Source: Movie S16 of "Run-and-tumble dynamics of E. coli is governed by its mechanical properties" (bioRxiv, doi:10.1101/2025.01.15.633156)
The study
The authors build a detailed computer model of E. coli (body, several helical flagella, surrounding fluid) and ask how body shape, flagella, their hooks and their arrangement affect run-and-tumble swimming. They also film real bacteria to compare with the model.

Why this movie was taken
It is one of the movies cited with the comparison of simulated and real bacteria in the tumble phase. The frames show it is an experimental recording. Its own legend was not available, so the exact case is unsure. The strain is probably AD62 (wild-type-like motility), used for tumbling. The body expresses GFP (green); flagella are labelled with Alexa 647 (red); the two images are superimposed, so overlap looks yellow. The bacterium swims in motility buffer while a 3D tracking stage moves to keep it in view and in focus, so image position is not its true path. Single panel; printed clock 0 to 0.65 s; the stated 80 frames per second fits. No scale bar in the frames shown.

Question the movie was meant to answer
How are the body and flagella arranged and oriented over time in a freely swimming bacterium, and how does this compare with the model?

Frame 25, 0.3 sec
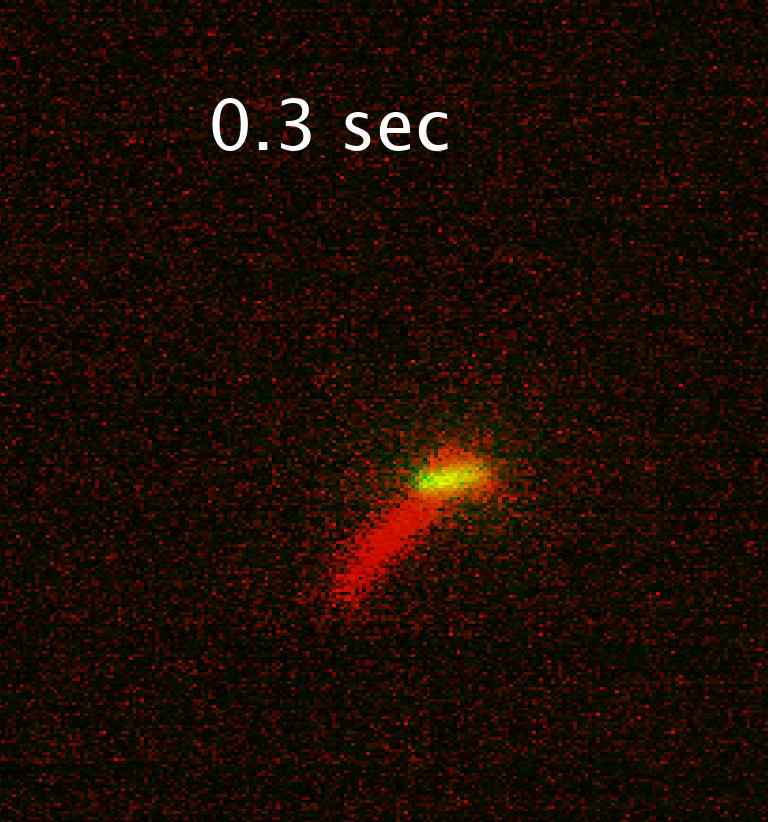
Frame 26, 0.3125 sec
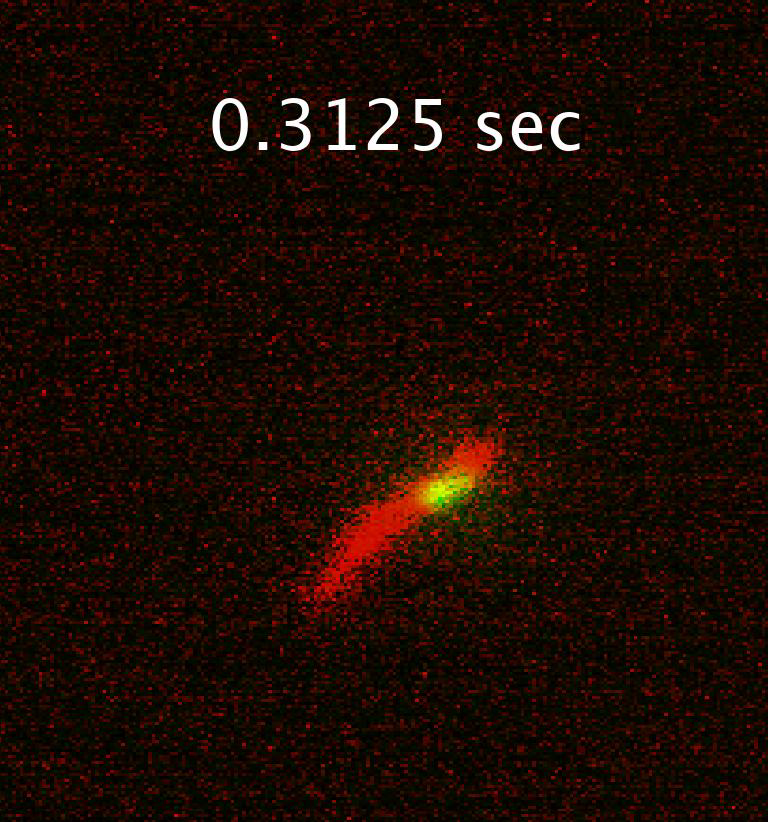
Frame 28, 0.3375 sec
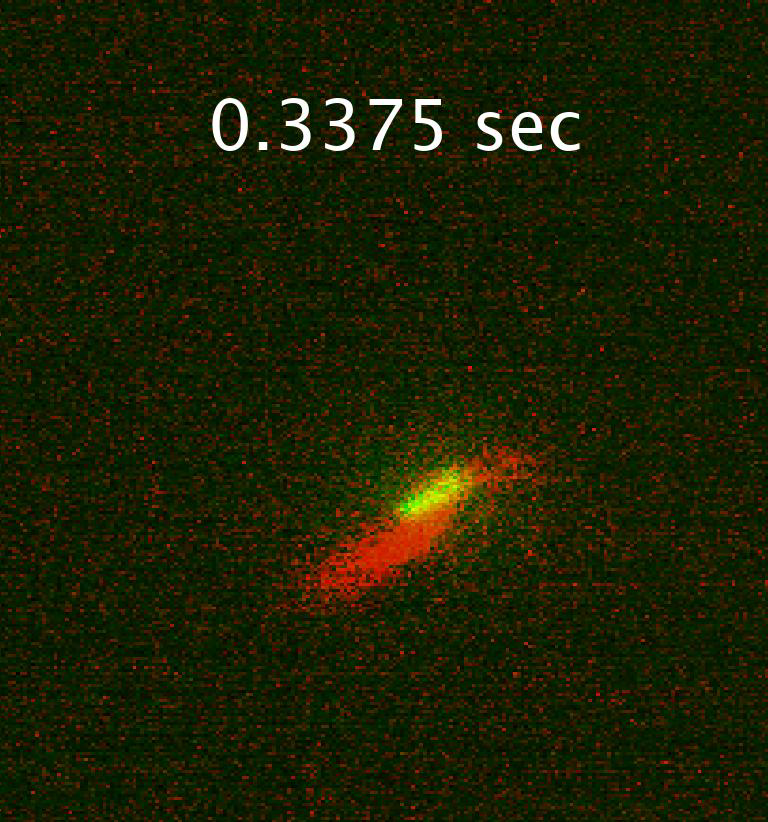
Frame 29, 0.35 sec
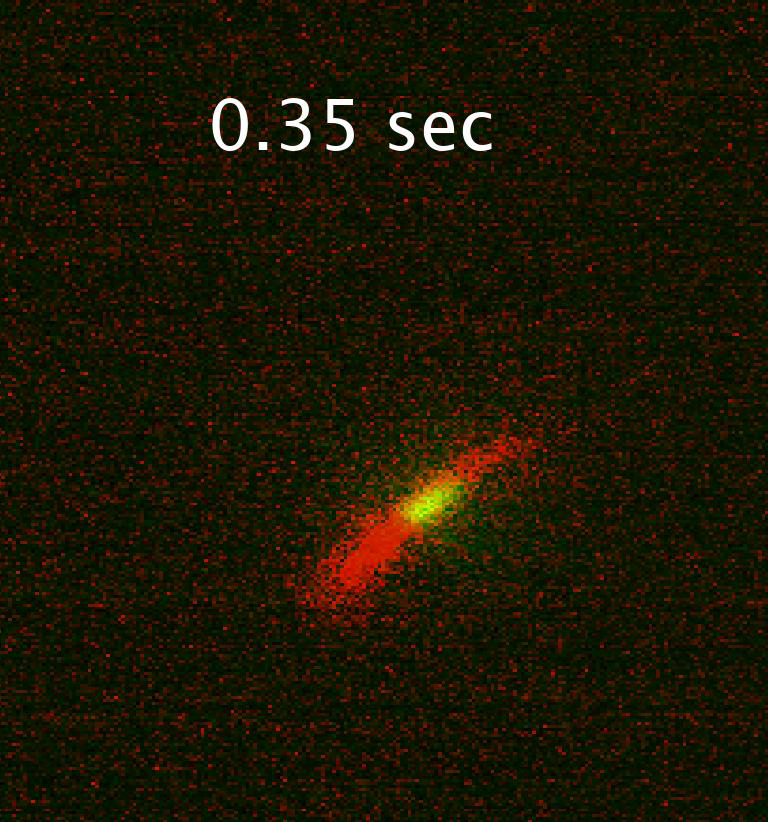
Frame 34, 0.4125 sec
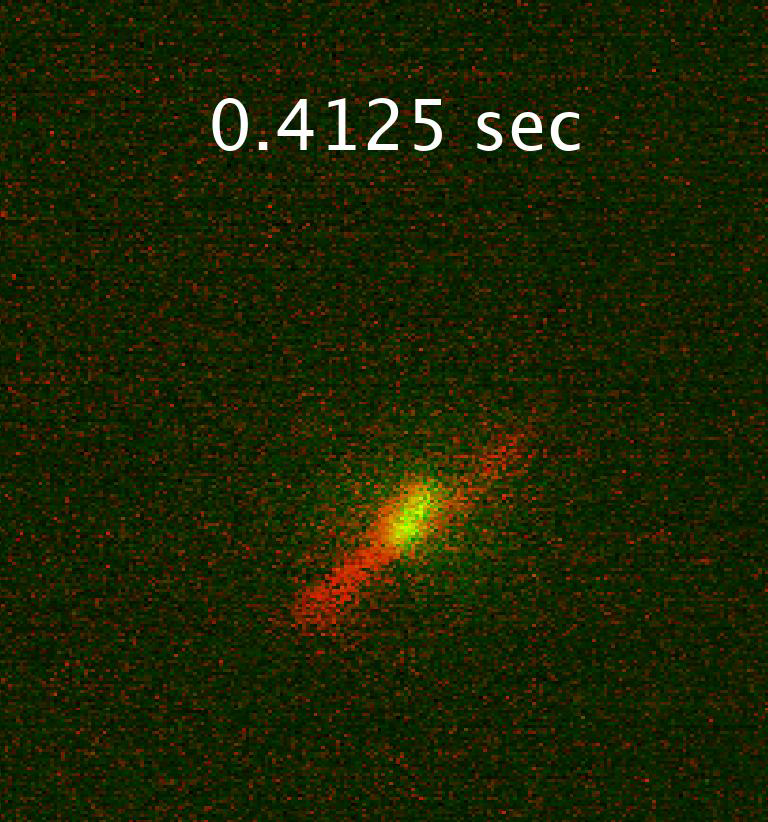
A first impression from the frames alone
Label moves from mostly trailing to mostly forward, as if the cell were transferring its bundle to the other pole. Seen: in the run, label trails the body and the leading pole is nearly bare. From 0.30-0.3125 s filament reaches past that pole. By about 0.475 s the groups look nearly equal, and by 0.5-0.5125 s most visible label is on the formerly leading side. The bare pole also switches: at 0.4375-0.4625 s the rear pole is bare and the front is covered. Established: peritrichous filaments on flexible hooks can bundle at either pole, and E. coli can swim with either end leading. Inference: part of this tumble may be stepwise recruitment to the opposite pole, which could reverse the run without the body turning. Tilt and focus also change the apparent shares, and the later body turn hides the outcome.

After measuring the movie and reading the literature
Tail filaments move to the front mid-tumble
In one filmed tumble of one E. coli cell, part of the labelled tail shifts from behind the body to ahead of it, but the body then turns end-on and swings round, so the film cannot show whether the bundle really changed ends.

The claim that would matter most, a reversed run from a bundle moved to the other pole, is not shown: the stage track, raw intensities, filament count and the end of the event are all missing. What can be tested is the movement of label in one tumble of one cell.

During the run 67% of the label lies behind the body and 4-5% ahead. Around 0.275 s the body yaws and filaments run along its side to the front pole. By 0.325 s a quarter lies ahead, and by 0.4375-0.4875 s about 39%, against 33% behind. Up to then total red is level, so gain matches loss, and the result survives changes of axis and cutoff. At 0.4375-0.4625 s the rear pole is the barer one in 3 of 3 frames; but which pole is bare also alternates earlier, at frames 28-32, as the body wobbles. The first reader's observation is real.

What follows is weaker. From about 0.5 s the trailing remnant fades without extra gain in front; its light moves into the body-overlapping zone and displayed total falls by about 20%. Recruitment in steps is possible, but a line fits nearly as well.

The body also turns, contrary to the proposal: it foreshortens to near end-on at 0.4875 s, then swings about 180° in projection. If it rocked back from end-on, the label finishes at its original rear pole; if it passed through, at the opposite one. Direct axis tracking gives the original pole; the tilt sequence leans to pass-through. I cannot decide.

In Movie S13 a smaller forward excursion (26% of label, about 0.3 s) returns to the rear, so forward filaments alone do not predict a pole change. S14 shows no comparable lasting excursion. The partial form is thus in 1 of 3 other recordings, completed transfer in none.

The paper lists this movie as one reverted flagellum and prints frame 40 in Fig. 10(a). In sequence, the thick group there stands on the old leading side and the thin filament on the old trailing side. About 40% of label in front is hard to square with a single moved filament, though filaments cannot be counted. I found no time course in the passages read.

Tail-to-head filament transfer is already published for jammed, non-switching E. coli, and reversals for stuck wild-type cells. What is left is a partial shift in one free-swimming tumble, and a caution about reading Fig. 10(a) from one frame. Cause and mechanism are untested.

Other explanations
1. The body turns and the bundle ends at its ORIGINAL rear pole. Following the axis through frame 40 without a flip puts the label at the old rear pole: 0.35 vs 0.12 in frames 45-47, the reader's own refutation condition. If the body passed THROUGH end-on at frames 40-41, identity swaps. For pass-through: smoother tilt sequence (0, 57, 84, then about 103, 129, 163°, inferred from blurred lengths), and one same pole would be barer in frames 36-38 and 45-47. Against that second argument: the bare pole alternates at frames 28-32, differs little at 42-44, and is about even by 48-49. Original pole about 45%, opposite pole about 35%, neither or mixed 20%.
2. Defocus or tilt faking the shift. Against for frames 23-39: level total, matched gain, body width steady (22-33 px). Less than 10% for the main effect; likely for the late trailing loss.
3. Body sliding back past nearly still label: in the image the label median moves little (about -10 to -55 px) while the body moves from +52 to -34 px (frames 21-38). The same relative motion seen from another frame; the cell may have reversed or only stopped.
4. One reverted flagellum (authors' label). Forward label of 0.39-0.42 with a thick front group makes one moved filament unlikely (about 20%), not excluded without a count or raw data.

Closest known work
Nearest: PMC7326100 (opened): labelled filaments of a non-switching E. coli mutant roll from tail to head and re-bundle there, with or without body rotation, when jammed in swarms or thin layers (bulk-grown cells included). Same: tail-to-head filament transfer. Different: no motor switching, jammed cells, completed reversal. Left as new: a partial tail-to-head shift during a tumble of one tracked cell of a probably wild-type-like strain in liquid.
PMC7522084 (passages): W3110 reverses 180° without body reorientation when stuck in agarose, and cites Turner et al. 2010 for normal-to-curly bundle reversal. Turner 2010 itself was not found or read, nor were the older fluorescent-filament papers, so the literature check is incomplete.
PMC8291660 (word search): models bundling and turning angles; no relevant match.
PMC3917375 (word search): no match.
PMC12173490 (passages): published version of the source.

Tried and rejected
Step counting to infer filament number: two steps no better than a line, three slightly better, so no filament count claimed. Bare-pole contrast as proof of a pole switch: rejected as decisive because it alternates with wobble. Automatic pole tracking in S1, S13 and S14 swaps sign in tumbles and end-on views; only visually checked S13 stretches were used. Image drift as swimming direction: rejected, no stage track. Filament pitch or form not measured: no scale bar in the movie.

